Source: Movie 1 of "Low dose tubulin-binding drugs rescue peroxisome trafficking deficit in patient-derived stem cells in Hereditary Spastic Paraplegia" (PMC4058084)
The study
The authors grow olfactory neurosphere-derived (ONS) cells from nasal biopsies of healthy people and of people with Hereditary Spastic Paraplegia carrying SPAST (spastin) mutations. They measure acetylated α-tubulin in fixed cells and track peroxisomes in living cells, with and without low doses of tubulin-binding drugs.

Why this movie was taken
It is the representative example from a healthy control-derived ONS cell, labelled "Control" in the frame; a companion movie shows a patient-derived cell. Peroxisomes are labelled with a GFP reporter delivered by BacMam (CellLight Peroxisome-GFP) and appear as green dots; nothing else is labelled. It is a single panel, taken at 630× total magnification with an oil objective. Fields were acquired in 3D every 2 s for 2 min, and stacks were collapsed to a maximum-brightness 2D image for analysis. The printed clock runs from 00:00:00.000 to 00:02:00.149. Scale bar 10 µm. The file has more frames than time points, and movie compression reduces image quality.

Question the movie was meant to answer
How do individual peroxisomes behave over two minutes in a control-derived cell, and do they all behave alike?

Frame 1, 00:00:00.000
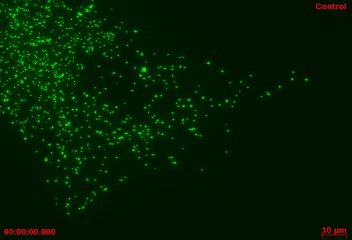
This control-derived olfactory neurosphere cell keeps its peroxisomes, small organelles that oxidise fatty acids and break down hydrogen peroxide, as hundreds of separate bodies, each lit by the peroxisome-GFP reporter. In other mammalian cells, most peroxisomes at any moment jiggle in place, tethered or confined by cytoplasm and neighbouring organelles, while a minority ride microtubules, with kinesin generally driving them toward plus ends and dynein toward minus ends. Spastin cuts microtubules, and SPAST mutations may therefore alter the tracks, including their acetylated, long-lived fraction. This cell supplies the healthy baseline: which peroxisomes travel, how far, and how often.

At time zero the organelles are mostly discrete dots, not a network of tubules. They crowd into what is probably the thicker cell body, and thin out through the spread cytoplasm into tapering extensions, the longest ending in a sparse file of peroxisomes far from the crowd. That file suggests delivery along a microtubule bundle, though the tracks are unlabelled. A few brighter spots, one conspicuous at the edge of the sparse zone, could be clusters or larger peroxisomes; projection through depth can also overlay separate ones. A single frame cannot yet tell carried peroxisomes from stationary ones.

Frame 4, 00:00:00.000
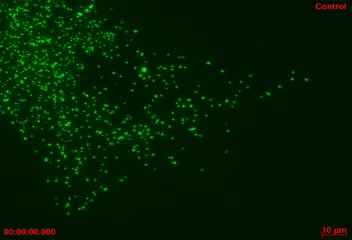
The peroxisomes have not had time to do anything yet: the clock still reads zero, and every one, from the crowded cell body to the sparse file in the long extension, keeps its place. These frames most likely repeat a single time point, since the file holds more frames than the cell was sampled, so the stillness says nothing about whether a given peroxisome is tethered or awaiting a motor. Even peroxisomes riding microtubules would look motionless here.

The repeat does set a floor for later reading: slight changes in a peroxisome's brightness or sharpness at this stage come from compression, not from the organelle. Real transport should appear as a peroxisome shifting its position relative to its neighbours once the clock advances. In other mammalian cells, motor-driven runs reach several tenths of a micrometre per second or more, enough for a visible step within one 2-second interval.

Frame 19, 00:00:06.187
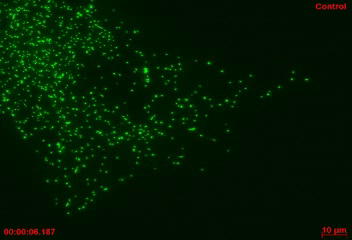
The control cell's peroxisomes now separate into a restrained majority and a mobile minority. With the clock running, most keep their neighbours or shift only slightly over six seconds, as expected for organelles held by tethers or crowded cytoplasm. The sparse file in the long extension barely moves, so if microtubules delivered those peroxisomes, they are now mostly parked.

A few peroxisomes in the spread cytoplasm go further. Beyond the lower margin, one leaves its neighbour and advances outward in three successive steps of about 1.7, 1.7 and 2.5 µm. Its steady direction, unchanged brightness and pace near 1 µm/s suggest one organelle pulled by a motor along a microtubule. The neighbour it left also shifts about 2 µm the same way. Closer to the lower tip, another peroxisome stays beside its partner until about 4 s, then appears roughly 3 µm away, stretched along its path, probably because it moved while the stack was acquired.

The conspicuous bright body stays nearly in place but lengthens, and small peroxisomes line up beside it, mainly in the last step. That fits a cluster rearranging better than whole-body transport; fission or overlap in depth remains possible.

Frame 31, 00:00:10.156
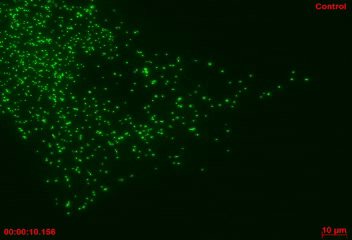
The control cell stops one peroxisome and reverses another, so neither motion nor direction is a fixed property of the organelle. Beyond the lower margin, the peroxisome that had been running outward takes one shorter step of about 0.9 µm and then stands still from 8 to 10 s, as if its motor had detached or a tether had caught it. Closer to the lower tip, another peroxisome goes about 2 µm further outward by 8 s, then appears 4 µm back inward by 10 s, at up to 2 µm/s. Such a reversal could reflect opposing motors on one cargo or a change of track.

Beside the bright body, the small peroxisomes lined up against it swing aside and by 10 s form a compact pair roughly 3 µm away, about 0.7 µm/s if they are the same organelles. The bright body remains, which favours a cluster shedding loosely associated members over transport of the whole. In the lower cell body, another tight group loosens and an elongated peroxisome appears nearby, either truly stretched or smeared by movement during the stack.

The long extension's file stays parked, except that one dim member of its innermost group appears about 2 µm inward.

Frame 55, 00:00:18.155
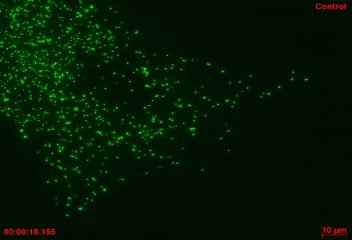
The control cell now shows both phases of long-range transport: a directed run that halts, and a parked peroxisome that restarts. Along the lower margin, a faint peroxisome that had been still at 10 s travels outward about 2.8 and then 2.4 µm in successive steps, roughly 1.3 µm/s. It does not move between 14 and 16 s, then advances only about 0.9 µm by 18 s. Sustained direction at that speed suggests a microtubule motor, and the halt could mean the motor detached, met an obstacle or handed the organelle to a tether.

Further out, the peroxisome that had stopped at 8 s holds its place to within the measuring error until 16 s, then steps about 2 µm outward by 18 s. So the mobile minority is probably not a fixed class: a peroxisome can switch states within seconds. The one that had reversed comes back beside its stationary partner by 12 s and stays near it.

Beside the bright body, the compact pair comes apart by 12 s, as expected of two touching organelles more than of one dividing. The bright body loosens and tightens in place, supporting a cluster. The elongated peroxisome in the lower cell body is gone by 12 s, which favours motion smear over a lasting tubule. The long extension's outer file remains parked.

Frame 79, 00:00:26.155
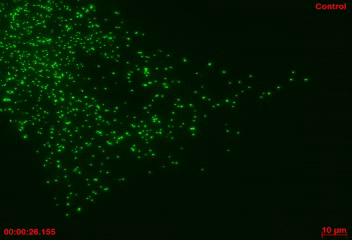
The control cell continues the restarted run and sends the same peroxisome on past neighbours that stay put. In the sparse cytoplasm beyond the lower margin, it advances about 7.5 µm in 8 s, in nearly even steps of 2.1, 2.3 and 2.5 µm, and then slows to 0.6 µm as it arrives. The pace, just over 1 µm/s, fits a motor that stays engaged on a microtubule until the end; the path also bends, as a curved track would. Having run, parked for about 8 s and run again, this peroxisome shows that one organelle can be both a resident and a traveller. Three peroxisomes within a few micrometres barely shift, so the local cytoplasm is not flowing and carrying everything with it.

A second peroxisome crosses the edge of the peroxisome-poor region toward the bright cluster, covering about 8 µm from 18 to 24 s at up to 1.7 µm/s while a nearby one stays still. It looks stretched along its path, again favouring motion smear over a stable tubule.

At the cell body's edge, several peroxisomes form a loose string by 22 s and then bunch beside two that hold still, possibly through short runs or movement into focus. The long extension's file stays parked.

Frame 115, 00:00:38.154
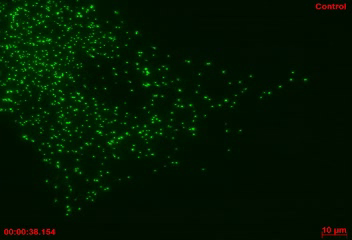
The control cell runs peroxisomes in both directions along one side of the peroxisome-poor region, possibly the nuclear area. From 26 to 30 s, a peroxisome moves about 6 µm outward toward the bright cluster, close to the line another had just taken. From 32 to 36 s, one moves about 4 µm the other way, toward the crowded cell body, and stops beside a stationary peroxisome. Repeated use of this corridor suggests a microtubule or bundle there. The inward pace, roughly 1 µm/s, suggests a minus-end motor such as dynein if the microtubules radiate from the cell centre, but neither motor nor polarity is labelled.

Along the lower margin, one of two close peroxisomes steps outward about 1.8 µm, then 1.7 µm more by 30 s, slips back about 1 µm and parks from 34 s. Its partner stays put, again favouring individual motor engagement.

The bright body opens between 28 and 34 s into several distinct peroxisomes and is compact again by 36 s, so it is a reversible cluster. At the cell's opposite edge, several peroxisomes likewise draw into a tight row by 34 s, then loosen. The long extension's file remains essentially parked.

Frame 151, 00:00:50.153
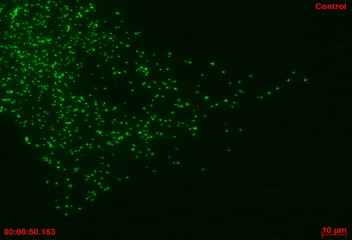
The control cell opens its bright cluster again and redistributes the members. By 48 to 50 s, several distinct peroxisomes occupy a wider patch where four or so sat packed together at 44 s, and the tight group beside it also spreads. The members were probably held close by loose contacts or shared local tethers, without fusing into one large organelle. In other mammalian cells, disrupting contacts between peroxisomes and the endoplasmic reticulum makes peroxisomes more motile (PMC6307868).

Near the upper margin, a peroxisome holds its place until 46 s, shifts just over 1 µm outward by 48 s and stops again. Such an abrupt start probably reflects motor engagement or tether release. A dimmer one nearby moves almost 3 µm outward by 44 s and then about 1.6 µm back, another short reversal. At the lower tip, a peroxisome leaves its group by 44 s and settles a few micrometres aside.

In the long extension, the file is still until 48 s. By 50 s, two members have stepped about 0.6 and 1 µm inward, and a dim one has apparently moved almost 3 µm inward, while others between and beyond them stay fixed. That argues against retraction of the whole extension and fits separate brief motor pulls.

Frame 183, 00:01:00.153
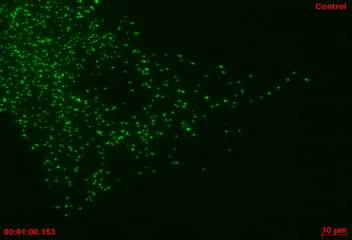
The control cell loosens one of its temporary peroxisome gatherings. A compact group at the cell body's edge, intact at 50 s, has broken up by 52 s, and separate peroxisomes occupy that margin afterward. So rapid a breakup fits release of weak contacts or individual motor pulls better than division of one large organelle.

In the long extension, the innermost peroxisome leaves its partner and by 60 s appears about 3 µm inward, while the rest of the file barely moves. That again speaks against retraction of the extension, and suggests peroxisomes here can be engaged singly.

Near the upper margin, a bright peroxisome steps about 2 µm outward between 52 and 54 s, then creeps up beside a stationary neighbour. Along the lower margin, the peroxisome that had been parked since 34 s restarts and moves about 5.5 µm outward by 60 s, in uneven steps with a near-stop at 56 s, so a rest of some 18 s did not end its travel. Most other peroxisomes remain confined, so transport is still individual and intermittent.

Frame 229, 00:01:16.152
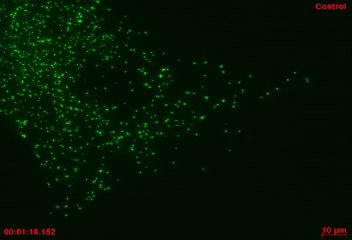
The control cell now transports some of its brightest peroxisomal bodies, which had mainly been rearranging in place. From the cluster on the outer side of the peroxisome-poor region, a bright body moves outward between 62 and 68 s in steps of about 1.7, 2.2 and 2.2 µm, near 1 µm/s, then stays there through 76 s. The cluster loses about two fifths of its signal as it leaves, so a real part of it departed. A second body starts nearby and travels outward almost in parallel over the same seconds, stopping 2 to 3 µm away. Neighbours between and beside them stay put. Simultaneous motors on neighbouring tracks could explain the pairing, as could a shared local pull.

Another bright body, near the lower margin, starts by 70 s and covers almost 9 µm by 76 s, leaving a dimmer peroxisome at its origin. These bodies could be single large peroxisomes or several carried together; either way, large size or close packing does not prevent travel.

The extension's innermost peroxisome moves inward in short bursts, about 7 µm between 62 and 74 s, and reaches the group at the extension's base. The rest of the file and the peroxisomes isolated beyond the lower margin stay parked, which argues against bulk flow.

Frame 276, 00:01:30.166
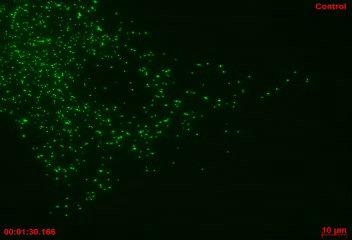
The control cell runs a peroxisome past a parked one at the edge of the crowded cell body. At 76 s an elongated, moving peroxisome meets a parked one and the combined signal nearly doubles; by 78 s the mover is a short streak beyond it along the margin, and by 80 s it has joined a small group already sitting about 6 µm further on. At about 1.5 to 2 µm/s, this fits motor transport along a microtubule near the margin. The parked peroxisome returns to its earlier brightness and keeps its place through 90 s, so nothing appears to have split from it. A stationary organelle therefore need not block the track.

Direction is not fixed either. The bright body near the lower margin that had just run outward waits until about 82 s, then moves back inward, slowly at first and about 3 µm in the last 2 s, for roughly 7 µm by 90 s. On the way it overlaps a stationary peroxisome at 88 s and emerges on the other side. This could reflect a switch from kinesin to dynein, or a change of track. Meanwhile, the extension's outer file and the isolated peroxisomes beyond the margin stay parked, so these movements remain local and individual.

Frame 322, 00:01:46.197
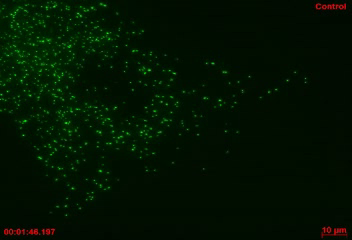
The control cell returns a bright body to the cluster on the outer side of the peroxisome-poor region. The body that had settled outside this cluster leaves its parking place after 92 s and moves inward, by about 2.5 µm to 96 s and 2 µm more to 98 s, near 1 µm/s. The cluster's signal rises by about two fifths as it arrives, and its members sit compactly from 100 to 106 s. So regathering here comes largely from transport, probably by a minus-end motor such as dynein, followed by reversible contacts or shared tethers, although overlap in depth could exaggerate the packing.

The other bright body already moving inward, from near the lower margin, covers about 6 µm more by 94 s, then slows. Near the base of the long extension, a bright peroxisome leaves its partner after 102 s, moves about 3.4 µm inward by 106 s at up to 1 µm/s and arrives near a dimmer stationary one.

Toward the lower tip, an elongated peroxisome at 94 s becomes a round spot 2 to 3 µm outward by 96 s and then stays parked for 10 s. That again fits motion smear during a brief motor-driven run, then detachment or tethering. The extension's outer file and the isolated peroxisomes beyond the lower margin remain essentially parked.

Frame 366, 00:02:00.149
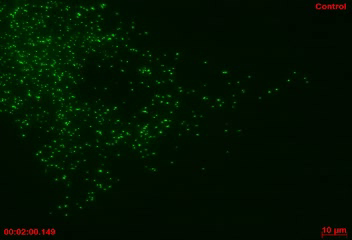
The control cell makes its longest apparent run in the closing seconds. The bright peroxisome that had left the base of the long extension travels inward along the upper margin, covering about 15 µm in 14 s. Its first step, roughly 4 µm by 108 s, apparently takes it past a dimmer stationary peroxisome; it pauses until 110 s, moves 1.6 µm, makes another 4 µm step by 114 s and continues in steps of 1 to 2 µm. This suggests minus-end transport, probably by dynein, with pauses or brief detachments. The bypassed peroxisome keeps its position and lower brightness, which argues against one replacing the other.

Toward the lower tip, the bright peroxisome that had run outward and parked begins to creep back by 116 s and moves about 4 µm inward in the final 2 s, ending close to where its outward run began. Its path back nearly matches its path out, so it may have used the same track in both directions.

The cluster beside the peroxisome-poor region loosens and tightens again in place, so its contacts look weak and reversible. The extension's outer file and the isolated peroxisomes beyond the lower margin barely shift.

Over two minutes, then, this healthy cell's peroxisomes do not behave alike: most stay confined, while a few make intermittent runs in either direction.

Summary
This healthy cell holds most of its peroxisomes in place and moves a few at a time, probably by motors on unlabelled microtubules. From 0 to 120 s the overall layout barely changes: a crowded cell body, a peroxisome-poor region that may be the nuclear area, and a sparse file in the long extension.

Within this stable layout, single peroxisomes start, stop, restart and reverse. One ran outward beyond the lower margin from 0 to 8 s, stood still until 16 s, then went about 9.5 µm further by 26 s, past stationary neighbours. Inward runs followed at 32–36 s and, over about 15 µm, at 106–120 s. Bright bodies also travelled outward, at 62–68 s and 70–76 s, and both later came back, after 92 s and after 82 s.

The bright cluster opened and closed at 28–36 s, opened again at 48–50 s, lost a bright body at 62–68 s and regained it by 98 s. Neighbours that stay put argue against bulk flow. Intermittent motor engagement, opposed by tethering or crowding, is the likeliest explanation.

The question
The movie largely answers this for one cell: the peroxisomes clearly do not all behave alike. In the sparse cytoplasm, about nine in ten of the brighter peroxisomes have a counterpart within 1 µm of the same place 2 s later, against one in ten by chance. Yet only about 40% of the starting places are still occupied at 120 s, so many peroxisomes shift eventually. Those isolated beyond the lower margin and much of the extension's outer file barely move, while runs at 18–26, 62–68 and 106–120 s cover roughly 6–15 µm. Individual peroxisomes also change state. In related patient and control cells, 10–15% of peroxisomes were fast movers (PMC4882512), which fits this picture.

The movie does not give an exact mobile fraction or true speeds. Sampling every 2 s, crowding and depth projection make identities uncertain, and microtubules are unlabelled. One control cell cannot show how SPAST mutation alters transport.

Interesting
1. The bright cluster disperses and regathers, and its signal falls and rises by about two fifths as one bright body leaves (62–68 s) and returns (94–98 s). It could mark weak contacts, shared tethers or converging tracks. I am fairly confident in the departure and return, but not in physical contact. Fast volumetric super-resolution with labelled microtubules and endoplasmic reticulum would test it.

2. The outermost position in the long extension holds one elongated spot at first but resolves into two from about 72 s, roughly 1 µm apart and almost 2 µm by 120 s. This could be fission or separation of touching peroxisomes. Confidence in the doublet is moderate, in fission low. Imaging DRP1 with a peroxisomal membrane marker, or inhibiting DRP1, would help.

3. Several peroxisomes run outward and later come back: one within 12 s near the lower margin, both bright bodies, and one near the lower tip that ends close to where it began. Moving peroxisomes also pass parked ones, at 76–80 and 106–108 s. Their cargo may carry opposing motors, or may change tracks. Confidence is moderate. Faster imaging with a microtubule plus-end marker, combined with acute kinesin or dynein inhibition, would separate these.

